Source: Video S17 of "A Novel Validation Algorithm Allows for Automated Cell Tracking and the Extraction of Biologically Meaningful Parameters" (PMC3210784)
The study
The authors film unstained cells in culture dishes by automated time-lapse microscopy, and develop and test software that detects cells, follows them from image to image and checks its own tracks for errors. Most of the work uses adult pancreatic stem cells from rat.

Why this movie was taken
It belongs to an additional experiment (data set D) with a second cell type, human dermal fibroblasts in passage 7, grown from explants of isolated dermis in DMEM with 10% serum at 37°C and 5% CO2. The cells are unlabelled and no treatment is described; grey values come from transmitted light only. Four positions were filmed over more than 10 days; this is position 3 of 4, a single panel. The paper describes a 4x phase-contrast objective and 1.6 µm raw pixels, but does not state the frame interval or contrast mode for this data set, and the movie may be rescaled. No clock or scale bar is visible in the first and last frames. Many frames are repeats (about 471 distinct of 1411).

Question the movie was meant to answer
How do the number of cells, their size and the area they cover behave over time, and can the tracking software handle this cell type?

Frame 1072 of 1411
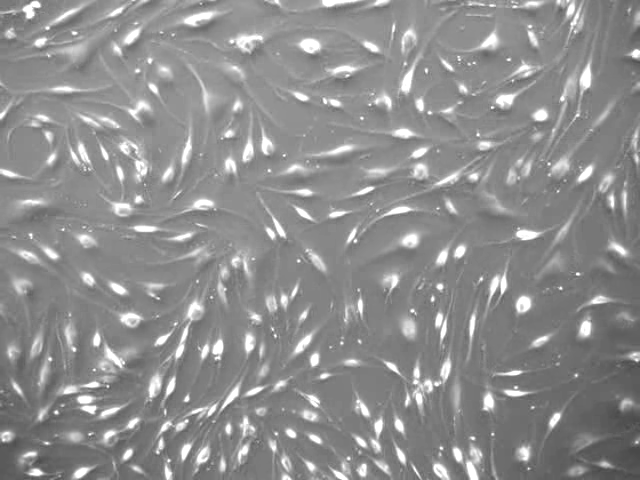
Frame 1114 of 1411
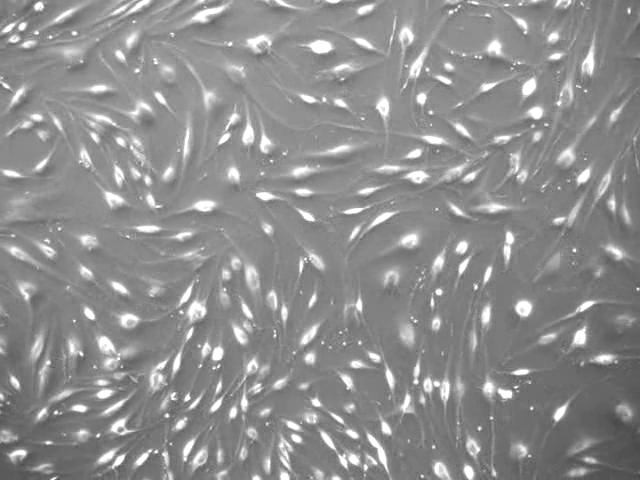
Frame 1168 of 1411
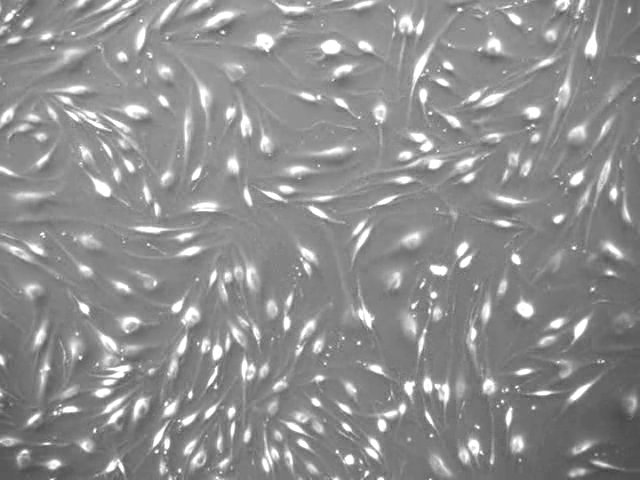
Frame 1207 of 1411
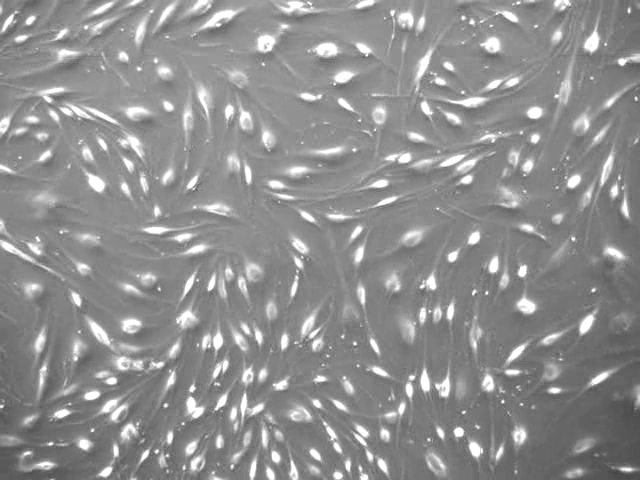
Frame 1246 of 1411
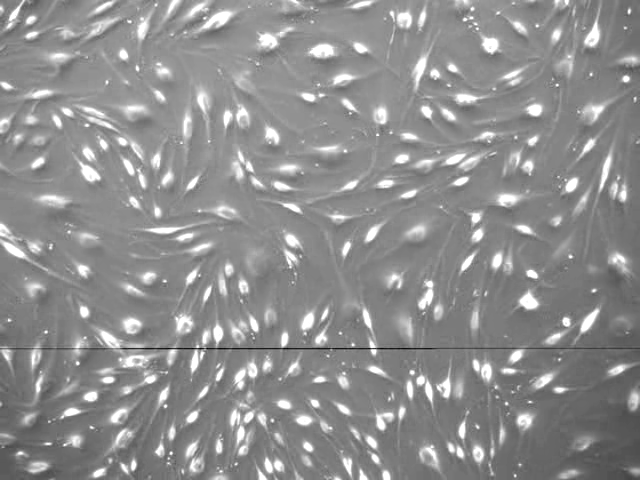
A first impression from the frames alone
A long-lived junction of three cell orientations persists although individual cells keep moving. From about frame 1048 to the end, a horizontal stack of spindles on the left, a bundle fanning downward and curved streams above and to the right converge on one thinly occupied spot near the splayed foot. The notes stress that streams loosen and rebuild within hours, yet this layout remains recognisable for roughly two and a half days at the inferred interval. Such a meeting point resembles a topological defect in a nematic layer, known in dense spindle-shaped cells. Here it is associated with a very thin or slowly moving cell, so the cell may pin the defect, or the defect may simply leave a sparse site where a cell can flatten. The geometry is visible; defect type and pinning are inference.

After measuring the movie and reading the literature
Stable meeting points in crowded skin cell layers
In a crowding dish of human skin fibroblasts, a place where streams of differently pointing cells meet kept its layout for about 120 successive images while the layer slowed down, and similarly lasting places occur in all four positions filmed, so the thin cell near it is not needed to explain it.

The first reader saw streams of fibroblasts meeting at a spot that kept its layout to the end of the movie. The lasting layout is real. I computed the local direction of the cells in every distinct image and looked for points around which it makes half a turn. The site contains two: a +1/2 where the horizontal row meets the steep bundle, and a -1/2 about 95 px to its right, where the curved streams meet. Both are tracked through all 122 images from frame 1048, wandering 7 and 9 px rms. They survive a threefold change of smoothing and appear in 19 and 20 of 21 sampled images in a field built only from cell bodies. The -1/2 is older than claimed, tracked from frame 709.

That the cells keep moving is only partly true. Near the -1/2, tracked cells moved a median 19.5 px over 24 images early in the window, but 6.5 px late, against a spacing of about 32 px. In the last 70 images, 10 of 15 nearby cells were followed throughout and stayed within one spacing. Earlier turnover is real but overestimated by broken tracks.

The junction is not unique. Seven of 113 tracks in this movie, including these two, last at least 100 images, and the other positions have 4 of 83, 10 of 98 and 8 of 50. Most tracks are short, and one of five lasting defects tested here failed the cell-body check (5 of 21). The pattern's memory grows as the dish fills: direction correlation over 96 images rises from 0.24 to 0.82.

The thin splayed cell is probably not a pin. Its foot lies well away from either core and shifts while the defect stays (by eye). Ten other lasting defects are as still as this pair, several without such a cell in the frame viewed. But some do have a flat cell near the core, I made no blinded count, and nobody ablated the cell. Lasting defects have slightly emptier cores, yet no deficit within 40 px and no link between lifetime and cell number.

The source paper text I read does not discuss orientation; its fibroblast figure, S2, could not be opened, and its legend lists proliferation, confluency and area. Stationary half-integer defects in crowded spindle cells, attributed to secreted matrix, are known in C2C12 myoblasts. This is another example, in dermal fibroblasts. Whether crowding, friction or matrix freezes the pattern is untested, and the roughly 60 h rests on an inferred interval.

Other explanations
These are not mutually exclusive.
1. A thin cell pins the defect (about 10%). No ablation and no blinded count of flat cells was made. For: the stem of the splayed cell runs along the lower arm of the -1/2; a flat pale cell also sits beside the +1/2 in about frames 1246-1333; by eye some lasting defects elsewhere also have a flat or angular cell near the core, such as S18 (566,306) and S16 (178,182). Against: the splayed foot lies about 60-100 px from the -1/2 core and over 100 px from the +1/2, and by eye moves up about 40 px while the -1/2 hardly moves; the -1/2 is tracked from 709, before the foot is clear (by eye); of 26 interior lasting defects, 10 besides this pair wander no more than 9.0 px rms, and several of those show no splayed cell at the core in the single frame viewed.
2. A defect leaves a sparse site where a cell can flatten (about 20%, as a minor contribution). For: lasting defects have fewer cells within 20 px (1.14 and 1.03, s.e. 0.16 and 0.15, against 1.39 at random) and a more distant nearest cell (16.0 and 16.7 against 13.4 px). Against: within 40 px there is no deficit (5.9 and 5.5 against 5.5), short-lived defects are much the same, and lifetime does not follow local count (rho 0.09, p 0.23; nearest cell p 0.06).
3. The layout lasts mainly because the same cells stay (about 45%). Strong for the last 70 images (10 of 15 nearby cells stay within a spacing); weaker before, when cells near the -1/2 moved 19.5 px per 24 images.
4. Fixed image background or detector noise (under 5% for this pair). Against: segmented-body field and smoothing scale agree; other positions do not share the field.

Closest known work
Nearest paper opened: PMC10019763, Crisscross multilayering of cell sheets. In C2C12 myoblasts most +1/2 defects self-propel, but a subset stays put because of secreted matrix; defect density plateaus near 2 per mm2; bilayers begin there. It credits Elsdale and co-workers with immobile frontiers between domains of embryonic lung fibroblasts. Same: spindle cells and stationary half-integer defects when crowded. What is left as new is small: human dermal fibroblasts, both signs, about 120 images; layering was not examined here.
PMC10372565 (opened by keyword only with no match; abstract): fibroblasts on ridges imposing +1 and -1 defects; imposed, not spontaneous.
PMC11459176 (abstract only): a model of friction, motility and a solid-liquid transition with nematic order.
PMC2107743 (Elsdale and Foley 1969) was not available, and Duclos and others 2016 is known only as a citation; either could already contain this.

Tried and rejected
Pinning by the thin cell: not needed, though not excluded. Defect lifetime or wander against local cell count: no relation (rho 0.09, p 0.23; rho 0.11, p 0.60, n = 26). Shared background as the cause: rejected for this pair. A first synthetic test failed to find the +1/2 centred on the sampling grid; repeated off-grid it succeeded. A registration check was lost when a script returned nothing, so drift is unmeasured; the lasting defects of the main movie shift in different directions.

